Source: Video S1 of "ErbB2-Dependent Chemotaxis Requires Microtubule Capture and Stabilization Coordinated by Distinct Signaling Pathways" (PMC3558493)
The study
The authors use human breast carcinoma cell lines (SKBr3 and T47D), activate ErbB2 signalling with the ligand heregulin β1 (HRG), and block individual signalling pathways to test what each does to microtubules and to migration in an HRG gradient.

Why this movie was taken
It is part of the tests of the PI3K pathway, using a small-molecule PI3K inhibitor (LY294002, spelled LY294004 in the caption). SKBr3 cells express EGFP-α-tubulin, which labels microtubules and also unpolymerised tubulin. The grey scale appears inverted, so darker means more fluorescence. Left panel (Ctrl): solvent only. Right panel (PI3K-inhib): inhibitor. Cells on collagen-coated glass were pre-treated for 1 h, then given 5 nM HRG and observed by live wide-field fluorescence microscopy with a 63× objective. The caption states one image every 4 min for 90 min; the file has 30 frames, which does not fit exactly, and no clock is printed. Scale bar 10 µm.

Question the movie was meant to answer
After HRG addition, how does the microtubule network behave over time with and without PI3K inhibition, and where in the cell do any differences appear?

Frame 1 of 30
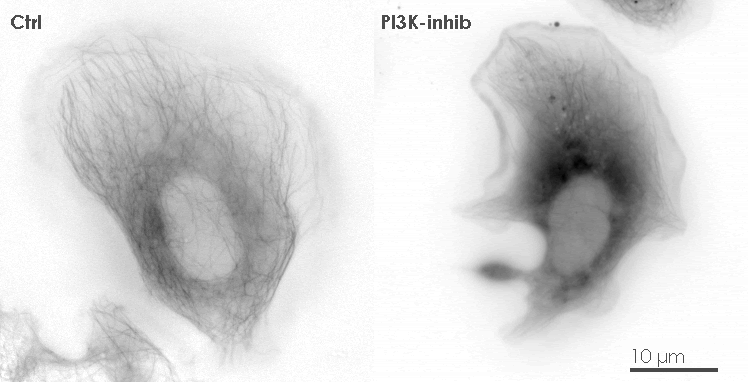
Each SKBr3 cell carries a microtubule array that is polymerised from tubulin dimers and lengthens or shrinks mainly at its outward-pointing plus ends. Heregulin binds ErbB3, which pairs with ErbB2, and the phosphorylated receptors recruit PI3K. The PIP3 it makes feeds Rac and Akt signalling, which in other cells drives lamellipodia and, through GSK3 and plus-end proteins, can let microtubules enter and persist near the leading edge. The experiment asks whether microtubules still do this when LY294002 blocks PI3K.

Both cells already look polarised, with the nucleus toward the narrow end and a broad lamella opposite. In the control, long microtubules fan from the perinuclear region into the lamella. Many end short of its faint outer margin, while others bend along it, and those crossing the pale nucleus lie above or below it, since the nucleus excludes most tubulin. The inhibitor-treated cell also has fine microtubules in its lamella, but strong diffuse EGFP-tubulin around the nucleus obscures much of the array. That haze could be free tubulin, higher expression or a thicker cell body in wide-field, so it is not evidence of depolymerisation. The inhibitor has already acted for an hour, so this is not an untreated baseline, and growth or stability cannot be judged from one frame.

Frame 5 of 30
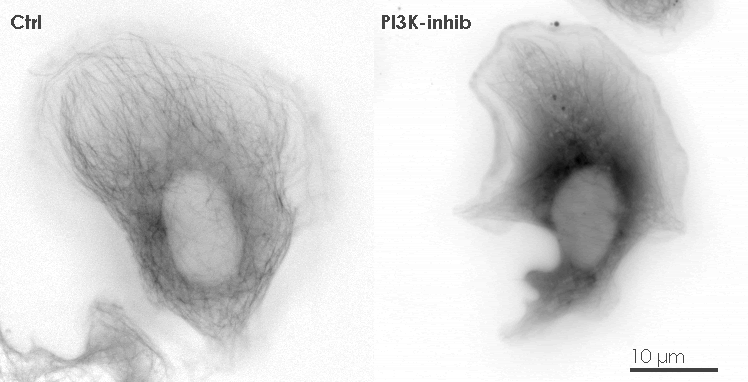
The inhibitor-treated cell pulls in a process beside its nucleus while its broad front holds still. The bulb on a thin stalk has already shortened by about 1 µm at frame 2, takes its largest step of about 2 µm by frame 3, then slows to a stub, for nearly 5 µm in all. Such a recoil suggests that an attachment let go and actomyosin tension drew the cytoplasm back, although neither is labelled, and the bulb's soft halo suggests that it stood partly clear of the glass. The cell can therefore still retract a protrusion under LY294002, but one event cannot show that PI3K inhibition caused it.

In the control, the microtubules keep rearranging within a nearly constant outline. Some now curve into the left front corner of the lamella, closer to its faint margin, consistent with plus-end growth or with sliding and bending of existing polymer. In the treated cell, fine microtubules still point forward. A few come close to the margin at the left front corner, but most fade a few micrometres short of it. This hints at a difference at the front, though images minutes apart cannot follow individual plus ends and the diffuse tubulin still hides many filaments.

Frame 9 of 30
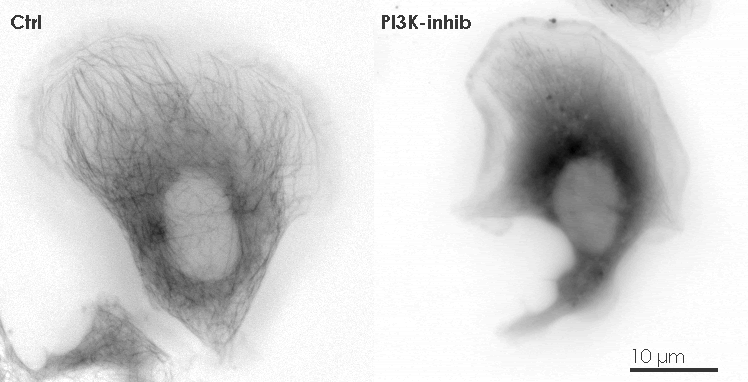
The inhibitor-treated cell shifts its nucleus about 1.4 µm toward the lamella and begins to spread at the same time. Its left flank creeps outward by a little over 1 µm and the front by about half as much, so LY294002 has not abolished protrusion. The tubulin-dense region just ahead of the nucleus, which may contain the centrosome, moves with it. The last stub merges into a smooth, concave flank and the rear narrows to a neck. The tail tip stays in place, so it probably remains attached while contraction at the rear, pulling from the front, or both shift the cell body.

In the control, the nucleus stays still while the rear tapers to a wedge. Microtubules that lie along both sides of the lamella drift inward, at roughly 0.2-0.3 µm per frame, as others appear nearer the edge. In other epithelial cells, actin retrograde flow is thought to bend microtubules parallel to the margin (PMC3404095), and the same flow is a likely carrier here, though actin is unlabelled. By frame 9 the array also leaves a sparse gap at mid-front. Treated-cell microtubules still mostly stop short of the margin, apart from a few fine lines along the right front, although softer focus may hide others.

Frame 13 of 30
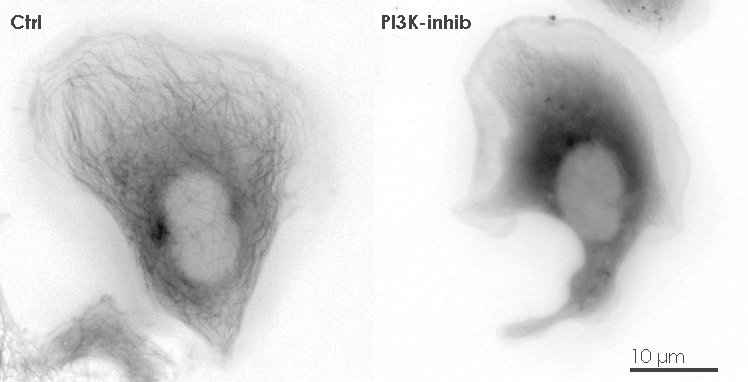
The control cell's microtubules now fill the sparse mid-front gap noted earlier, so that gap was temporary. From frame 10 onward, filaments sweep obliquely across it, and many bend to run beneath the front margin, while fewer reach the right flank. The slow inward drift continues at the left front corner and on the right, where earlier flank filaments have now merged with the dense array. Transport of existing polymer therefore accounts for part of the loss there, with new plus-end growth probably resupplying the margin. The dense spot beside the nucleus is probably the centrosome, with its sharpness varying with focus. The nucleus ends with an indented side, but nothing here identifies the force responsible.

The inhibitor-treated cell carries its nucleus roughly another 1.3 µm forward in small steps, together with the tubulin-dense region ahead of it. The rear neck thins and its concave flank smooths while the tail tip stays put. The left flank spreads by about another 0.8 µm and the front by less, so cell-body transport and slow protrusion both continue under LY294002. Its microtubules do not advance with the margin and still mostly fade before the pale rim, whereas control filaments curve along theirs.

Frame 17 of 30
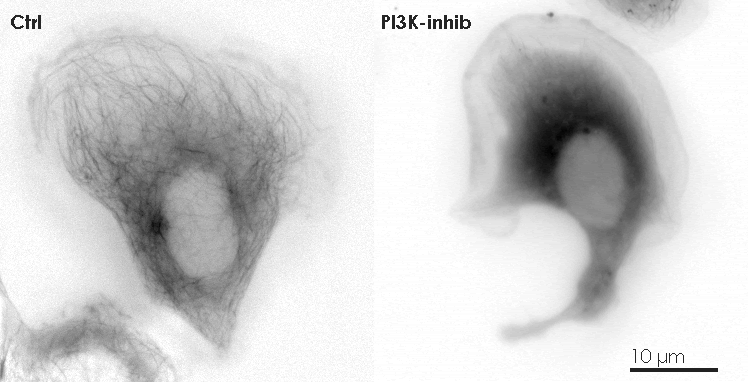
The inhibitor-treated cell moves its body forward faster than its margin spreads. The nucleus advances at an even pace, about 1.4 µm in all, while the front gains roughly 0.4 µm and the left flank somewhat more. The neck behind the nucleus stretches and the tail tip stays anchored. Tubulin-rich cytoplasm ahead of the nucleus becomes denser and spreads toward the rim, probably because the moving cell body thickens this region, though more free tubulin would look similar. Actomyosin could squeeze from the rear, or motors could pull on microtubules. Resolvable microtubules still mostly stop before the pale rim, although at frame 17 a few short ones poke into it. Entry under LY294002 is therefore rare rather than impossible.

The control keeps its outline and probable centrosome nearly fixed while its peripheral microtubules keep renewing. By frame 17 long filaments arc along the left front, and others hook around the right flank, so that flank is populated again. Filaments along the margin continue to drift inward at about 0.1-0.3 µm per frame without net protrusion, so the margin must be resupplied by growth or sliding. The nuclear indentation eases in frames 14-15, deepens at frame 16 with a filament crossing at the waist, and eases to a shallow notch by frame 17. It comes and goes, partly perhaps with focus.

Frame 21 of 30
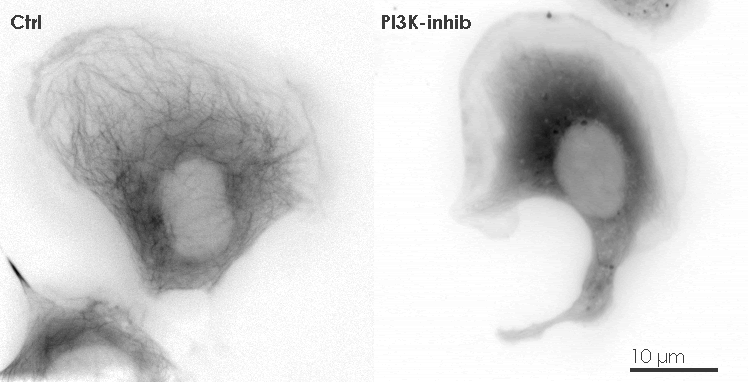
The control cell now releases its pointed rear, turning internal rearrangement into real shortening of the cell. The tip withdraws about 7 µm, with its largest step between frames 18 and 19, leaving a blunt edge between two corners. Adhesion release under actomyosin tension would explain this, though neither is labelled. The nucleus shortens and moves about 1.7 µm forward while the probable centrosome shifts much less, and microtubules pack into a band behind the nucleus.

On the control's right flank, microtubules that had run along the side now splay outward into a broader thin sheet, through new growth or as existing polymer is carried with it. At the right front shoulder, by contrast, the array starts to pull back by 1-2 µm. Others keep curving beneath the left front margin.

The treated nucleus creeps forward only about 1 µm and its left flank spreads less than 0.5 µm, while its neck thins and the tail tip holds. Yet this cell withdrew a process earlier, so its attached tail does not show that PI3K is needed for retraction. Its pale rim shows almost no resolvable microtubules. Its paler haze is not evidence of tubulin loss, since the printed labels fade too.

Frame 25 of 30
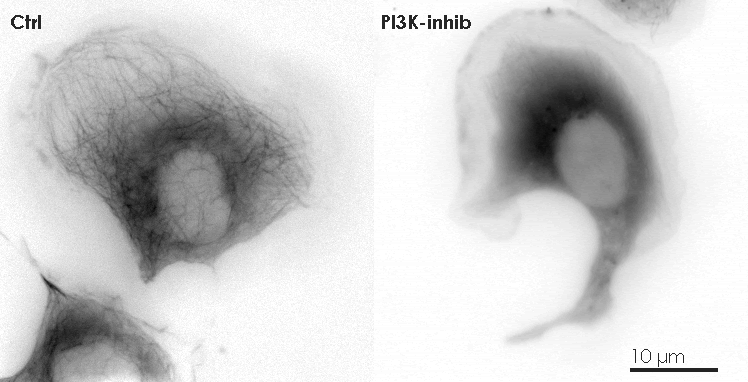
The control cell keeps taking in its rear, now unevenly, and gives up ground at its front as well. The left rear corner holds as a pointed tip, slipping only about 1 µm, while the edge beside it draws forward about 2-3 µm and becomes concave, as expected if tension pulls against a remaining adhesion, though neither is labelled. At the right front shoulder the microtubule array withdraws by about 3 µm, replacing a rounded front with a straight oblique border. Its margin-parallel filaments drift inward as it does so, which points to transport of polymer along with any shortening. The nucleus moves forward about 1.3 µm, and microtubules pack more densely beside and ahead of it. Microtubules still arc beneath the left front margin, where small tubulin-containing patches now lie outside the main array, perhaps ruffles or remnants of a margin that pulled back. The cell is compacting rather than advancing.

The treated cell does the opposite at its edge: its left flank spreads another 0.9 µm or so and its front about 0.5 µm, while the nucleus creeps forward about 1 µm. Its tail tip narrows and slides roughly 1 µm from frame 23 onward, suggesting a weakening adhesion. Its rim still shows no resolvable microtubules. A neighbouring treated cell also has a broad pale rim, yet at frame 25 one or two filaments reach most of the way across it, so such filaments can be resolved here and can still enter.

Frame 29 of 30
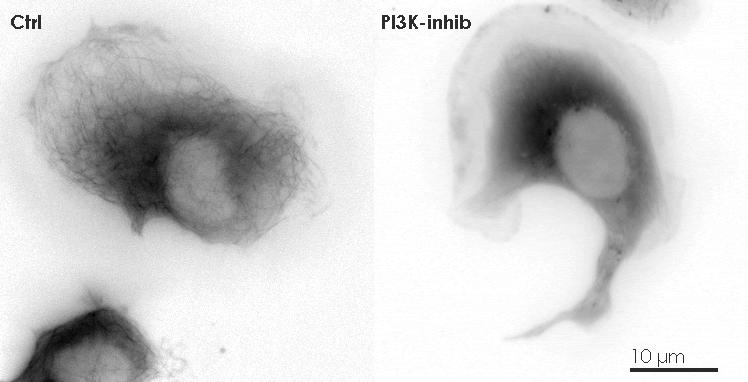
The control cell's last rear anchor is giving way. Its pointed left rear corner barely moves at first, then shortens faster after frame 26, by about 5 µm in all, leaving a small spike while the edge behind the nucleus rounds out. The nucleus follows about 2 µm forward and tubulin-rich cytoplasm crowds around it. Adhesion release under contractile tension still fits best. A neighbouring control cell also lets go: its corner, drawn out along a thin beaded thread that looks like a retraction fibre, recoils by 4-5 µm between frames 27 and 28, and the thread is gone by frame 29.

The control's microtubules become more curved and tangled along the left margin and right flank as the body shortens, probably partly because existing polymer buckles. They still reach near the edge, but the front gains little ground.

The treated cell's nucleus advances about 1 µm and its neck thins, yet its tail tip holds, so the earlier slip did not become a release. Its pale rim edges outward by up to 1 µm on the left, still without resolvable microtubules. Some spreading therefore continues under LY294002 without visible microtubule entry.

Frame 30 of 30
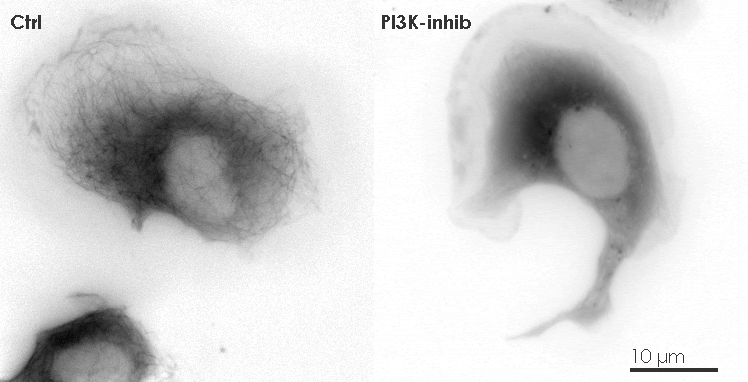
The control cell is still shortening at the last frame. Its rear edge and small spike draw forward by another 0.6-0.8 µm and the nucleus moves with them by about 0.5 µm, slower than in the intervals just before. The spike persists, so that anchor has not fully released. Ahead of the nucleus, the filaments look a little clearer than at frame 29, which focus alone could explain. Thin arcs and patches of tubulin lie at or just beyond the left and front margins, up to about 1 µm farther out, as new growth, sliding or a ruffle carrying polymer could produce.

The treated cell hardly changes: its nucleus, neck and tail tip hold, and its pale rim still lacks resolvable microtubules. Over the movie, the difference is therefore peripheral: control microtubules repeatedly reach the edge and drift back from it, whereas under LY294002 most stay where they are while the margin spreads away from them. This fits a need for PI3K in efficient microtubule entry or persistence there, since a few filaments do enter. One full cell per condition, without plus-end tracking, cannot separate growth from stability.

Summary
SKBr3 cells spread by actin-driven protrusion, while microtubules growing from the centre explore the lamella. Heregulin–ErbB2 signalling recruits PI3K, which may link the two. Printed time is absent; at 4 min per frame, frame 30 is about 116 min, but 90 min in total would give about 3 min per frame.

The control cell keeps long microtubules curving along its margins (frames 1–17, 0–64 min). Many drift slowly inward, about 0.1–0.3 µm per frame, while others appear at the edge. Its rear then releases in steps (frames 18–30, 68–116 min), withdrawing roughly 13 µm, and the nucleus follows by 5–6 µm. The array also pulls back 3–4 µm from the right front shoulder (about frames 19–27), so the cell compacts more than it migrates.

Under LY294002, a side process retracts early (frames 1–5, 0–16 min). The nucleus then moves about 7.5 µm forward while the tail stays attached and its neck thins. From about frame 5 the margin spreads steadily, by about 2 µm at the front, 4–5 µm on the left flank and 1 µm at the right front.

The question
The movie answers partly. In the control, microtubules repeatedly reach or arc along the lamella's edge, clearest in frames 9, 17 and 30. With PI3K inhibited, fine microtubules point forward early and a few come close to the left front corner (frames 1–5). As the margin spreads, the array does not follow. A few short filaments enter the rim at frame 17, and none are resolvable there at frames 25 and 30. A neighbouring treated cell, only partly in view, has a similar pale rim that filaments enter only occasionally (frame 25). The difference is therefore at the cell periphery, and fits a need for PI3K in efficient microtubule entry or persistence there.

Diffuse tubulin and softer focus late in the movie could hide filaments in the treated cell. One full cell per condition, no pre-heregulin images and minutes between frames prevent separating growth from stability, or establishing cause.

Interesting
1. The treated cell's pale rim widens, to about 4–5 µm at the front and left, and a small thin lobe beside the concave flank, already present at frame 1, enlarges. Protrusion thus continues without the array following. Breast cancer cells lacking Memo, another ErbB2 effector, likewise form lamellipodia that microtubules fail to enter (PMC7694686). In prostate cancer cells, though, LY294002 suppresses Rac1-driven lamellipodial extension (PMC4029798), so inhibition here may be incomplete or the spreading may use another route. The widening is fairly certain; absence of microtubules is less so. Imaging actin and EB1 by TIRF, with a phospho-Akt check, would test this.

2. Control microtubules drift inward from the margin while the outline holds, which suggests that retrograde actin flow carries them and that growth resupplies the edge. No comparable inward drift is detected in the treated cell, but few filaments lie in its rim to show it. Confidence is fairly high for the drift, moderate for its cause. Imaging actin and tubulin together every few seconds, with myosin inhibition, would test it.

3. The treated nucleus advances while the tail holds, although a side process released early; in the control, the rear retracts and microtubules become more curved. PI3K inhibition might slow adhesion turnover at the tail, but cell-to-cell variation is equally plausible, and light stress could contribute to the control's contraction. My confidence in the cause is low. Imaging paxillin and myosin across many cells, with inhibitor washout and reduced light exposure, would help.

